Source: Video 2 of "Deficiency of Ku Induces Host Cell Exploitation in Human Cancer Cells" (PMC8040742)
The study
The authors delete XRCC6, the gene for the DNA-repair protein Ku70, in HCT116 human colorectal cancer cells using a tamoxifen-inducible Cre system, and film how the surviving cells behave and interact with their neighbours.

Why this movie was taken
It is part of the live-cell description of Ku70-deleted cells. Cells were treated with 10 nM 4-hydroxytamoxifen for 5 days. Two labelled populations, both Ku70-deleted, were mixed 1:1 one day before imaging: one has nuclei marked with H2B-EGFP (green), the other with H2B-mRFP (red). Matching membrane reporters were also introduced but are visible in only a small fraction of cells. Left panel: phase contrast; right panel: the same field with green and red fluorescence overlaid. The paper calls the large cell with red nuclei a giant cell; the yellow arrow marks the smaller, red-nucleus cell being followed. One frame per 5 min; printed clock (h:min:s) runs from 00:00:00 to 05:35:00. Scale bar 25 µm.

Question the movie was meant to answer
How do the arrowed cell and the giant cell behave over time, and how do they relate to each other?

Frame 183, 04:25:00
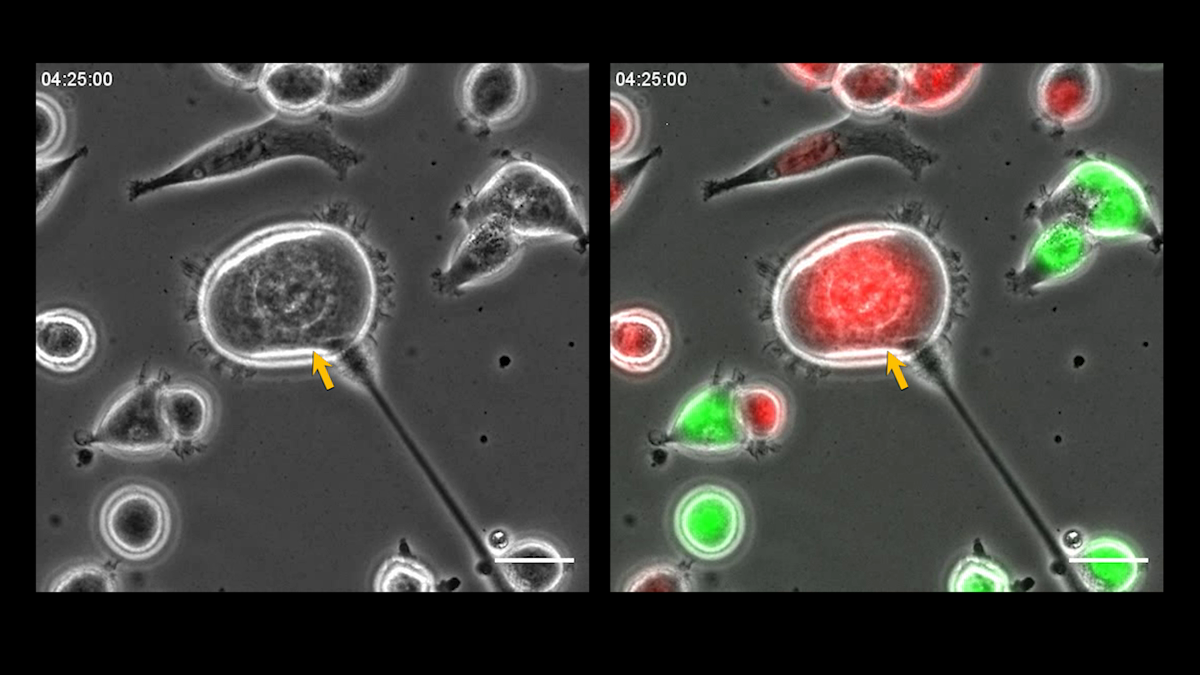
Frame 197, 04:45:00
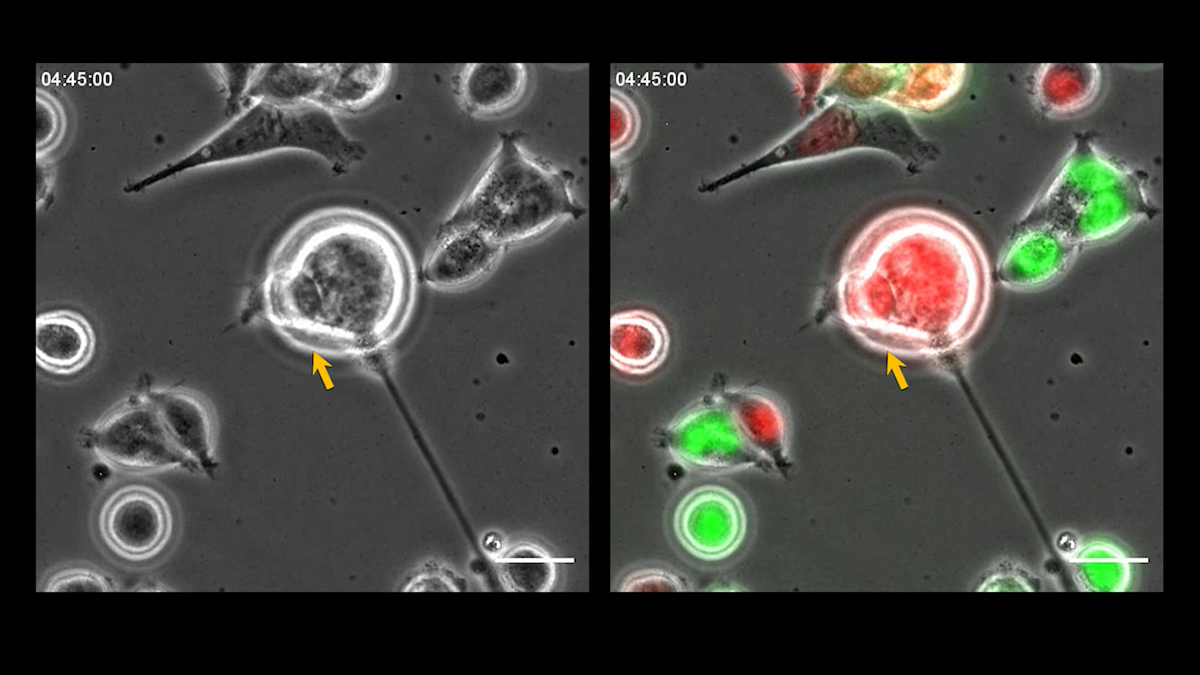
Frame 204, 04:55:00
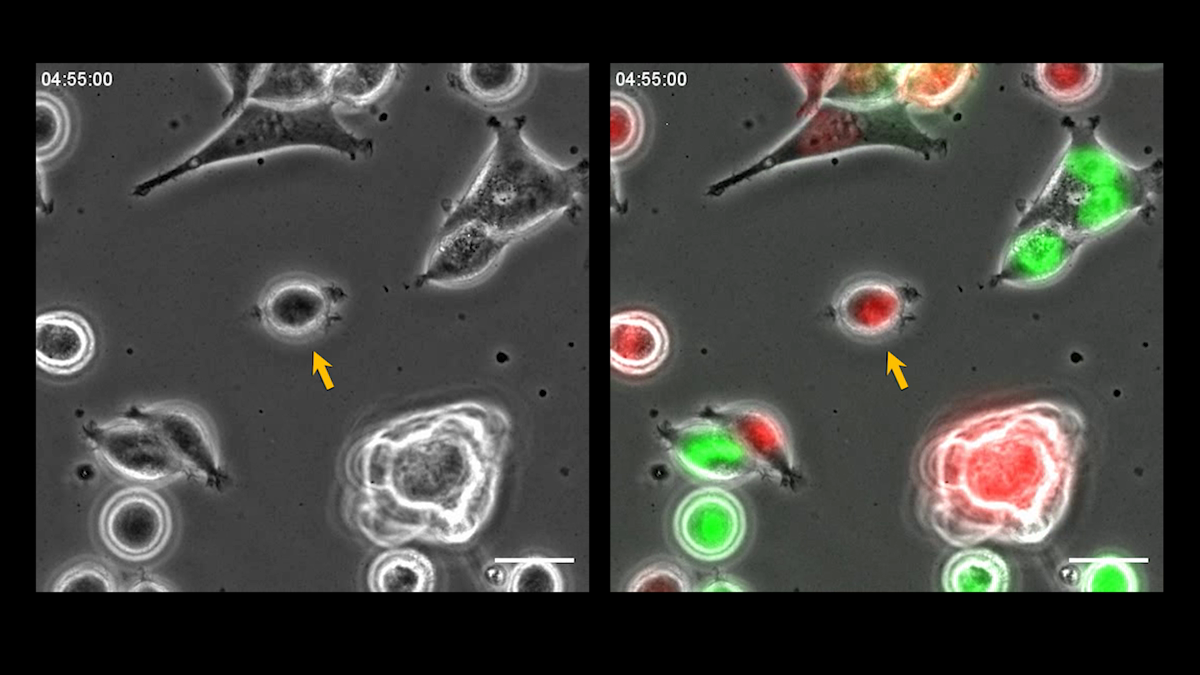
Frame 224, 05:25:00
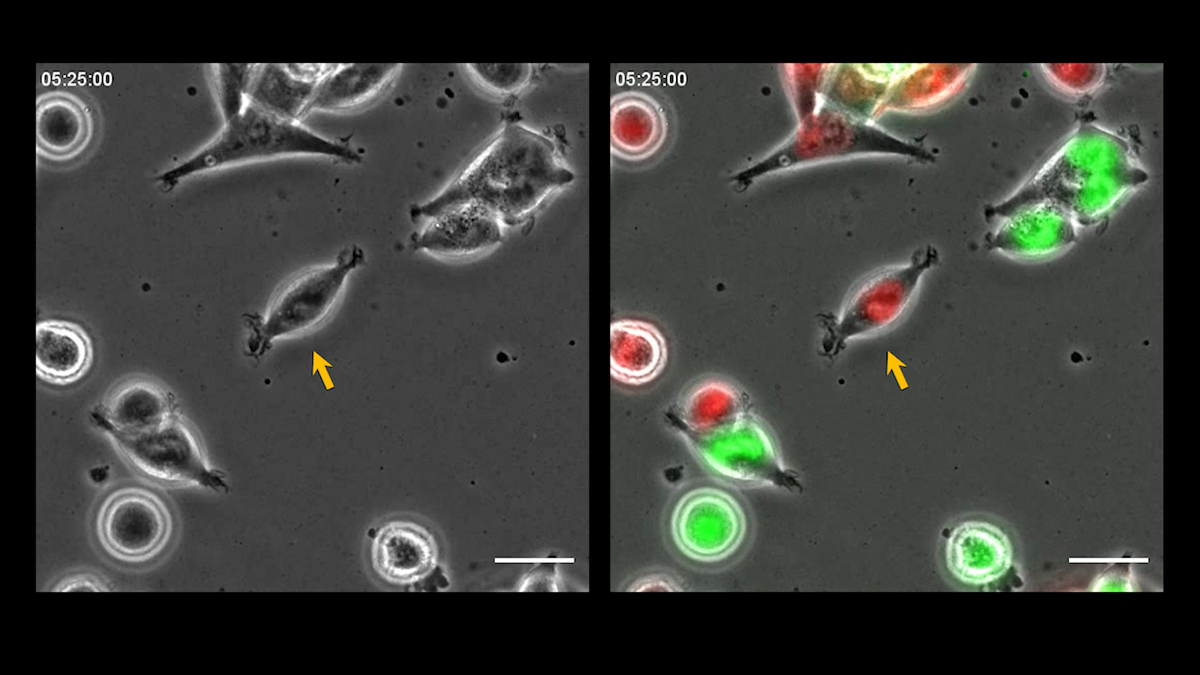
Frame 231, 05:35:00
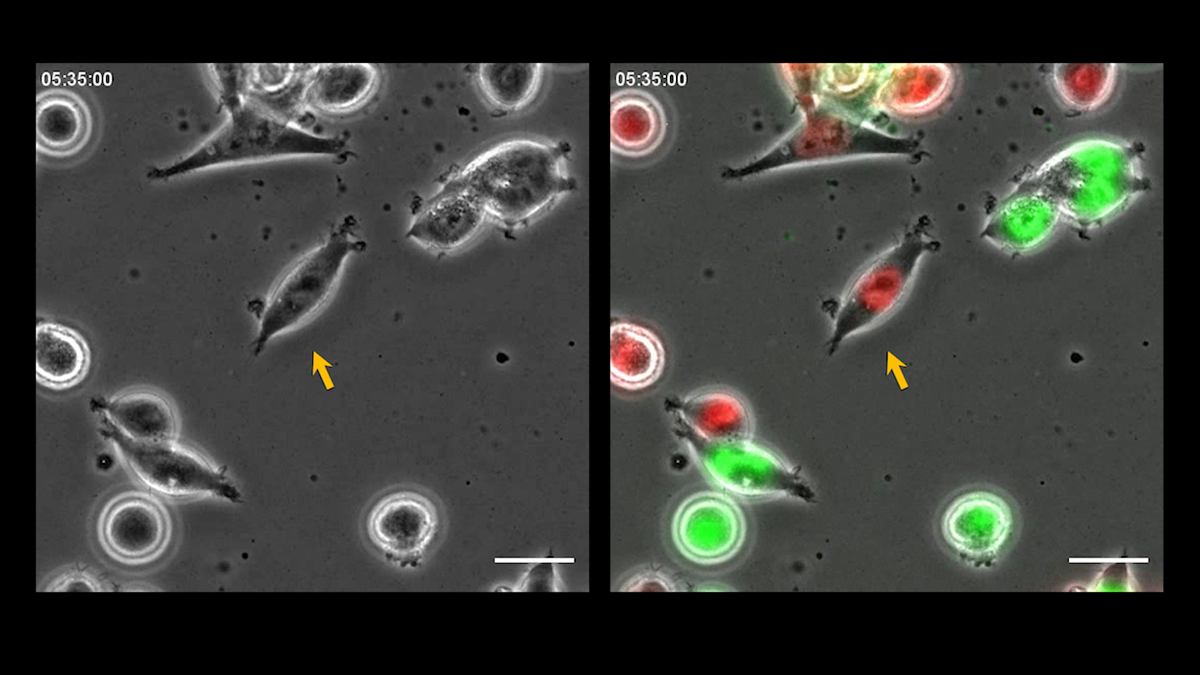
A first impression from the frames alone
The small cell may already hold the substrate outside the giant before separation. Seen: at 04:45 a dark ragged foot projects onto bare substrate next to the small lobe. At 04:55 the free small cell has a similar foot at nearly the same place (within a few µm by eye), although the giant has moved tens of µm. Inference: this foot probably belonged to the small cell, so at least part of that cell was in contact with the outside by 04:45. That favours a cell beneath or beside the giant, or one already partly emerged, over a sealed vacuole at that moment. The foot could also be a giant adhesion left behind and then replaced.

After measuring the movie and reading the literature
Small cell may grip the dish before separating
In one filmed release, a ragged foot appears on the dish beside a small cell ten minutes before it is seen free of a rounding giant cell; it may belong to the small cell, and the authors already say that the cell was partly outside by then.

Who owns the foot, and whether the small cell was ever sealed inside the giant, cannot be tested in this movie: there is no usable membrane label, depth or dye. What follows is one event.

A large, many-nucleated Ku70-deleted cell rounds up and drifts away, leaving a small cell behind. The first reader saw a ragged foot outside the giant just before they parted and proposed that the small cell already held the dish.

The foot is real. The file repeats images, so the event rests on three exposures, and fixed debris rules out stage drift. At 04:40 the giant and its halo cover the site. By 04:45 the margin has withdrawn, and a dark foot with a thin fibre lies on open dish beside the lobe holding the small nucleus. At 04:50, an image the first reader did not use, halo hides the foot, but the fibre remains and points at the small lobe. At 04:55 the free cell has a foot 3.2 um from the first one. From 04:50 to 04:55 the small nucleus moves about 3 um while the giant moves roughly 59 um.

I put 60% on the foot belonging to the small cell. Several measurements go against it. The 04:55 foot shares no pixels with the 04:50 dark structures, the fibre disappears when the giant goes, and between 04:45 and 04:50 nucleus and giant moved by similar amounts, about 6.5 and 7.5 um. A retraction fibre of the giant, followed by a new foot of the small cell, fits nearly as well; rounding cells do leave such fibres.

Movie 1 gives one similar case in three exits: feet beside the lobe at 03:10-03:20 and on the cell at 03:30. The other two exits are ambiguous or too crowded. Movies 4 and 7, viewed coarsely, showed none.

The wider inference, against a sealed vacuole, is weak. A foot at 04:45 would show that part of the cell was outside then; it says nothing about 04:40 or earlier. Ragged arms near 02:20 hint at a cell beneath the giant, but phase contrast gives no depth.

The source paper already says the cell began to exit at 04:45 by 'showing its cytoplasm outside of the host', and prints the same images. Inner cells leaving hosts alive is known from entosis. What remains is a small addition, the foot, and a caution that this movie does not establish enclosure. Depth sections with two membrane colours, or an impermeant dye, would decide.

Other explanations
1. Retraction fibre or adhesion of the giant, followed by a new foot of the small cell (about 35%). For: inside the giant's 04:40 footprint on the side that had withdrawn; ragged fringe all round the giant; fibre gone when the giant leaves; rounding cells leave retraction fibres (PMC10165398). Against: the remnant lies at the lobe and the fibre points to it at 04:50.
2. Sealed vacuole that opened between 04:40 and 04:45. Equally compatible with the same foot, because nothing outside is seen at 04:40. The foot does not decide between vacuole and beneath/beside.
3. Cell beneath the giant for hours. At 02:05-02:20 ragged arms and a dark strand run toward the giant's lower edge; suggestive only, since giant ruffles were already there and phase contrast gives no depth.
4. Artefact (drift, splice, compression): unlikely, given the fixed debris and the paper's own stills. Phase halo hides the site at 04:40 and 04:50.

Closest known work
Nearest: PMC8040742 (opened): same movie, states partial emergence at 04:45. Left as new: only the foot, its possible ownership, and the point that enclosure is not established. PMC7563411 (opened at passages): entosis review, inner cells can stay viable and leave the host; no substrate foot in the passages read. PMC5505699 (opened at passages): cell-in-cell among adherent cells with partly formed structures, on the way in rather than out. PMC10165398 (opened at passages): rounding adherent cells leave retraction fibres, the main rival. PMC8167051 (abstract only): leukocytes crawl beneath endothelium.

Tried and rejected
Automatic fringe scoring around the giant failed: masks merged with background, so not used. First panel offset (590) was wrong; 574 px on the blue channel (r 0.998 at frame 204, 0.96 at frame 217). Automatic nucleus tracking failed at 04:45 and 04:50 (merged with the giant); positions by eye. Darkness threshold in Movie 1 missed most visible feet, so no number is drawn. The 02:20 strand as proof of contact was rejected because giant ruffles pre-existed at its end.

